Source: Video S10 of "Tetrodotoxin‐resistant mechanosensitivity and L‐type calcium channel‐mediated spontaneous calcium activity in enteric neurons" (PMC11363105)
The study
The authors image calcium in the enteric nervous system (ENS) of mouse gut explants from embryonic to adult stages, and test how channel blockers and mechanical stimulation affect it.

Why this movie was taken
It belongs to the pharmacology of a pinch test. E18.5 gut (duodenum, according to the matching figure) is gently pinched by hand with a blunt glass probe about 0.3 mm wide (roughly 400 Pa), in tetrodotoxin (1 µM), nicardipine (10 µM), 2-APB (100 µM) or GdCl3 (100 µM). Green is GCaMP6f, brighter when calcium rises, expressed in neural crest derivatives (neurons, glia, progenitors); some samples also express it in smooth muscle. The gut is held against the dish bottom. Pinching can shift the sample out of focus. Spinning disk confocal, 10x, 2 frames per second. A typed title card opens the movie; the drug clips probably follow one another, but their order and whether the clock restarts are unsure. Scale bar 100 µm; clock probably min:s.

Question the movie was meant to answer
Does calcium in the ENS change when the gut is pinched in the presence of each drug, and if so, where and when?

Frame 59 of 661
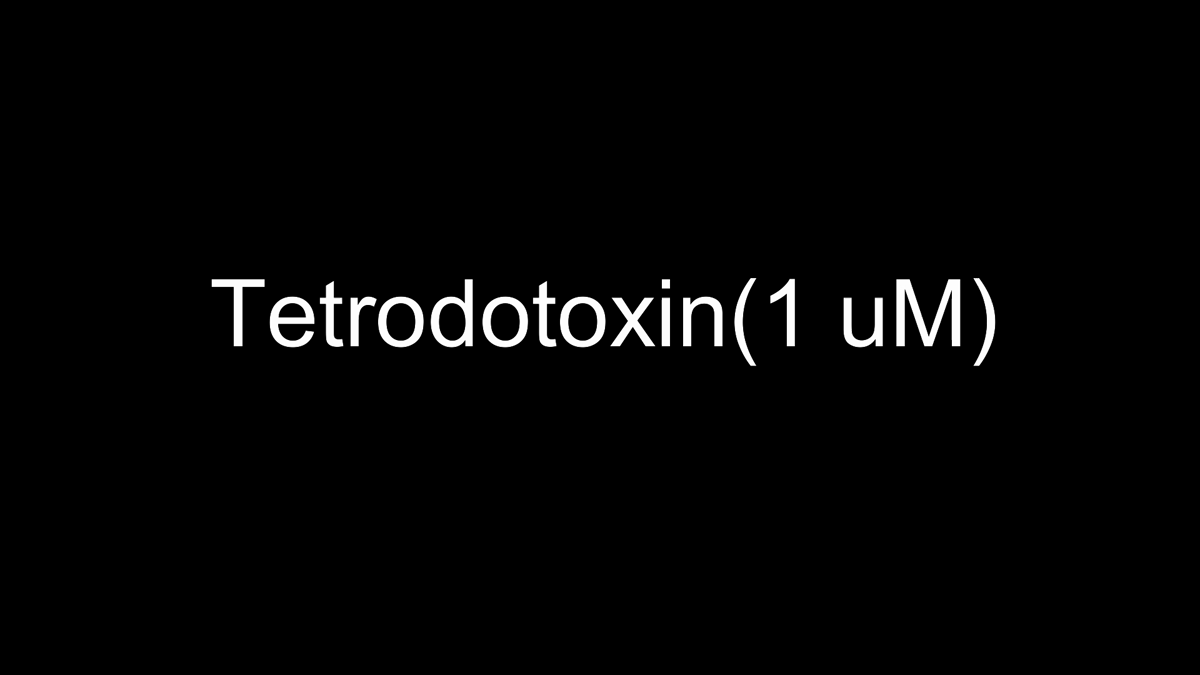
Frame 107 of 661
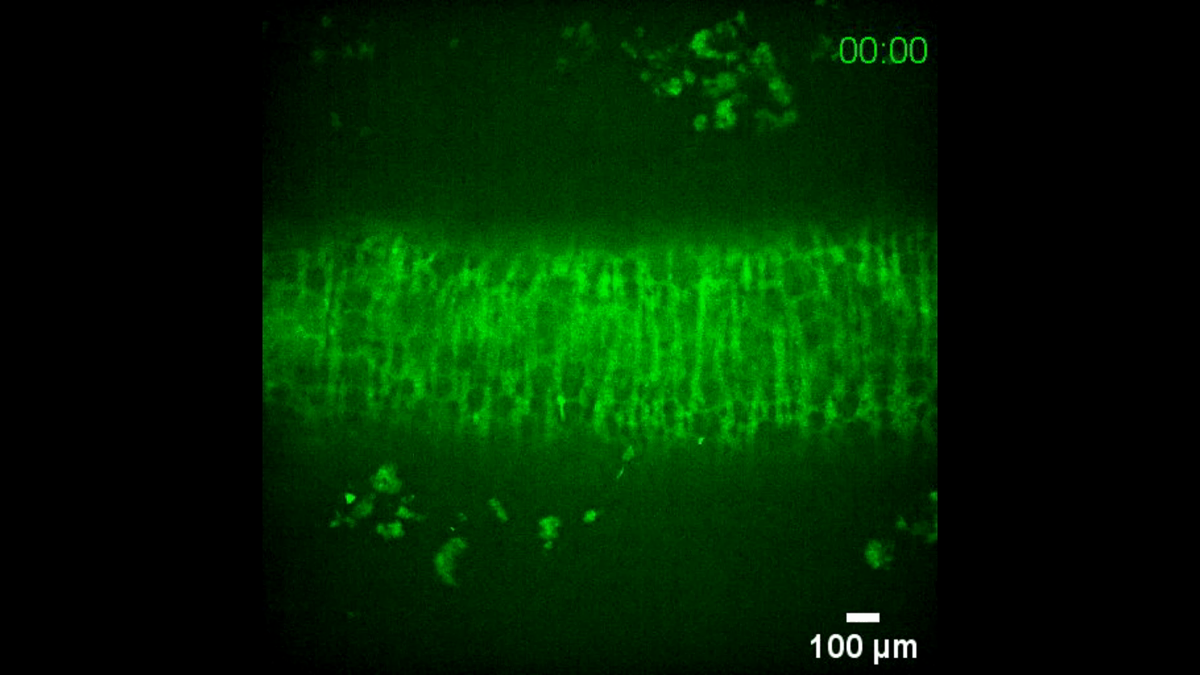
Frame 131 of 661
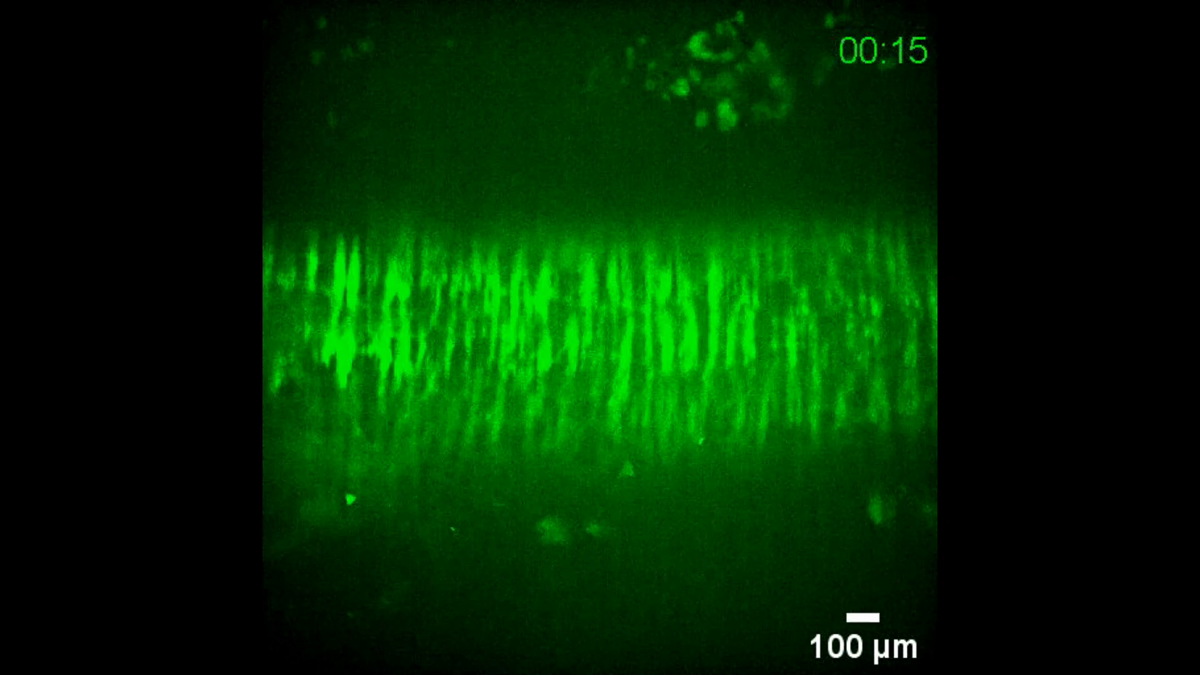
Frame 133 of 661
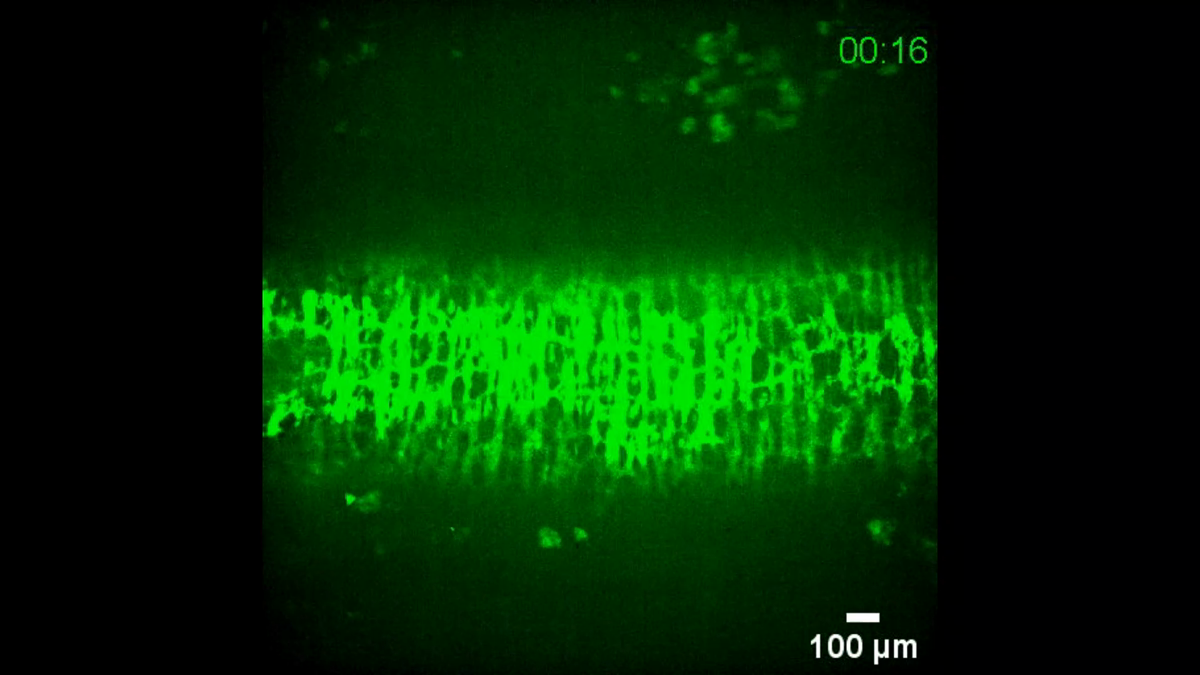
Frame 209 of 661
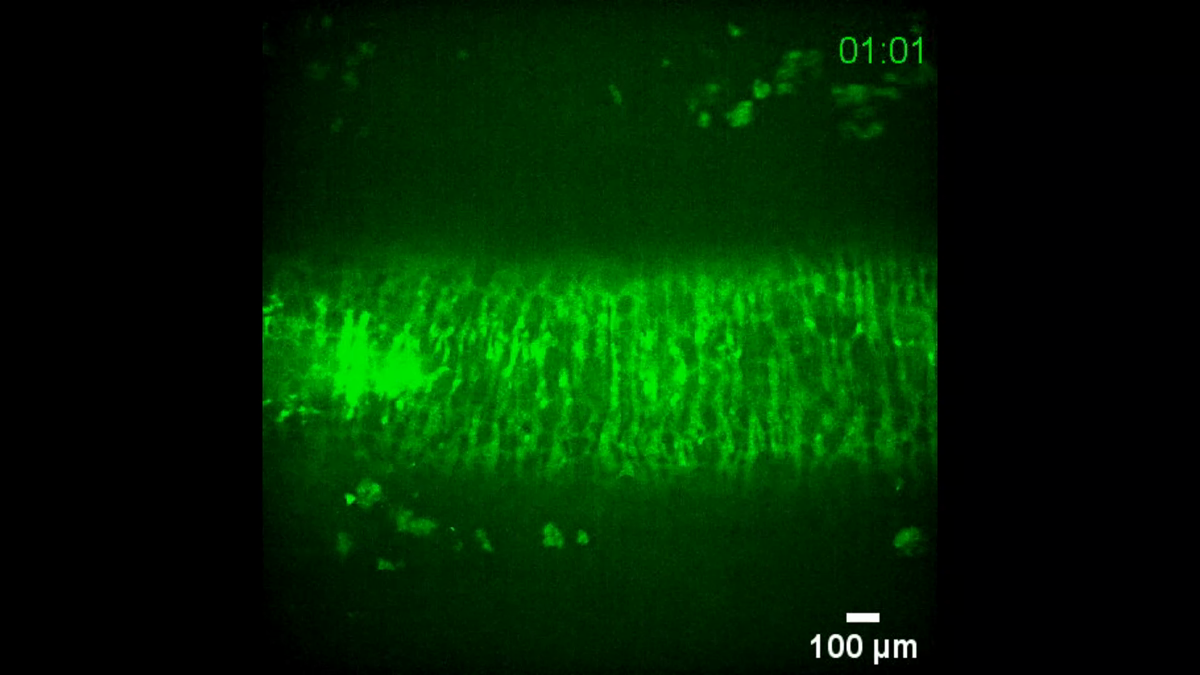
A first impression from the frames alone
Calcium reaches further crest cells seconds after the probe has left, despite tetrodotoxin. Seen: at 00:16 the middle of the plexus is saturated while one flank and the far end are patchy; by 00:21 both have joined the saturated mesh and the strands are sharp in both frames. Established: 1 µM tetrodotoxin blocks most neuronal sodium spikes, and GCaMP6f responds in well under a second. Inference: the later cells were probably reached by a signal that does not need TTX-sensitive spikes (ATP, glial calcium waves, gap junctions, TTX-resistant or calcium spikes, or pull from the contracting wall), or they have slower intrinsic responses. The wall is shortening during the same seconds, so contraction-driven secondary stretch is a specific alternative.

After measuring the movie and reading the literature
Some gut strands light seconds after a pinch
In one fetal mouse gut treated with tetrodotoxin, a pinch lit most of the enteric network by the first clear frame, but about a tenth of the strand area, mainly on the lower flank, lit one to four seconds after that, generally later the farther it lay from strands already lit.

Does calcium go on reaching new crest-derived cells after the pinch, although tetrodotoxin should silence most nerve spikes? The tests that would show passage between cells (ATP or gap-junction block, contraction stopped, cell-type reporters) cannot be run from these movies. What can be seen is late lighting, in one TTX clip.

When the image is sharp again at 00:16, 68% of the strand area that will saturate has passed half of its displayed rise. A fifth follows at 00:17, and 4,064 of 36,152 strand pixels (11%) only at 00:18-00:21, mainly on the lower flank and right half.

The first reader named two refutations. If all strands rose together, the late ones should already be climbing at 00:16. The 00:17 group is, slightly; the 00:18 group (142 before, 135) and the 00:19 group are not. If strands merely came into focus they should sharpen; the 00:18 group does not, the small 00:19 group does. Late patches light in order of distance from those already lit (40 patches, rho 0.59, p 0.0005), an apparent 20-40 um/s, though distance also follows the curved flank. Clipping hides true peaks, pre-pinch registration is weak and the tissue still moves.

The pattern is not special to tetrodotoxin. In 2-APB, 42% of pixels lag by one frame. Gadolinium shows little and nicardipine none. Drug-free gut at 2 frames per second has a small tail, but 96% of its strands had begun to rise by 9.5 s, so there slow rise explains most of it.

Why late? I put a short-range relay at about 40%. Contraction-driven stretch is next: flow suggests the mesh shortens 12-18% in the same seconds, though edge widths do not show it, and nicardipine lacks the tail; yet 2-APB has a tail with almost no strain. A delayed response to weaker direct strain, with no spread, is as likely as contraction. Messenger and cell type are untested, and "after the probe has left" is inferred.

The paper reports the TTX-resistant rise and plots one field average; it names propagation as a possibility without mapping it. The nearest opened work describes slow, patchy glial spread in adult colon. What is left is an unreported timing detail in a fetal, pinched, TTX-treated gut. Faster recording with P2, gap-junction and myosin blockers would decide it.

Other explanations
1. Secondary stretch from contracting or recoiling wall, about 25%. For: flow gives 12-18% circumferential shortening of the mesh from 133 to 137; the paper calls contraction synchronous with the rise; no tail in nicardipine, which should weaken contraction. Against: 2-APB has a tail with strain of 1.5% or less; edge widths show no narrowing from 133 to 145, in conflict with the flow. Nicardipine is one clip, pinched in another place.
2. No spread: weaker direct strain at the periphery gives a slower or delayed response in each cell, about 25%. For: group 135 was already raised at 133; late strands decay earlier; in S8 most late strands had begun by 9.5 s. Against: groups 137 and 139 stay at rest for one or two frames, which needs a true delay.
3. Rolling into focus, registration error or saturation, about 10%. For: movement, weak pre-pinch registration, rising sharpness in group 139, inconclusive window maximum for group 137. Against: strands are resolved and dim at 133, sharpness flat in group 137.

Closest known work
Nearest opened: PMC4639702 (passages). Wnt1- and GFAP-GCaMP3 adult mouse colon; apparent neuronal spread of about 130 um/s during motor complexes and "stepped" or "patchy" glial spread over seconds with no wave front, authors unsure whether it truly propagates. Same: slow patchy spread in crest-derived cells. Left as new here: fetal gut, a pinch, TTX present, onset ordered by distance; one clip.
PMC11363105 (source, opened): same movie; TTX-resistant rise reported, late ordered recruitment not.
PMC9991307 (abstract opened): distension raises calcium in over 85% of colonic myenteric neurons, reduced by gadolinium and paxilline; no spread timing.
PMC3801083 (passages opened): imaging review; returned passages describe no mechanically started wave.
PMC11458798 (not opened; search result): CaV1.2- and gap-junction-dependent calcium waves in embryonic gut mesenchyme, a different cell type.
Mechanically started glial calcium waves are general knowledge, not checked here in an opened enteric paper.

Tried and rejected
Band percentiles without registration: motion-confounded. Plain threshold of 200: mixes amplitude with onset; replaced by half rise from a pre-pinch baseline. Diameter from edge threshold: disturbed by glow at the upper edge and in conflict with flow strain, so contraction timing is left open. Loss of the tail in nicardipine as evidence for a CaV1.2-dependent relay: dropped, one clip with a different pinch. A check returned nothing and checks failed on a software argument; rerun as 33-34. S9, S11, S13 viewed, not measured: S9 weak and diffuse in the frames viewed, S11 blurred, S13 pinched millimetres from the view.

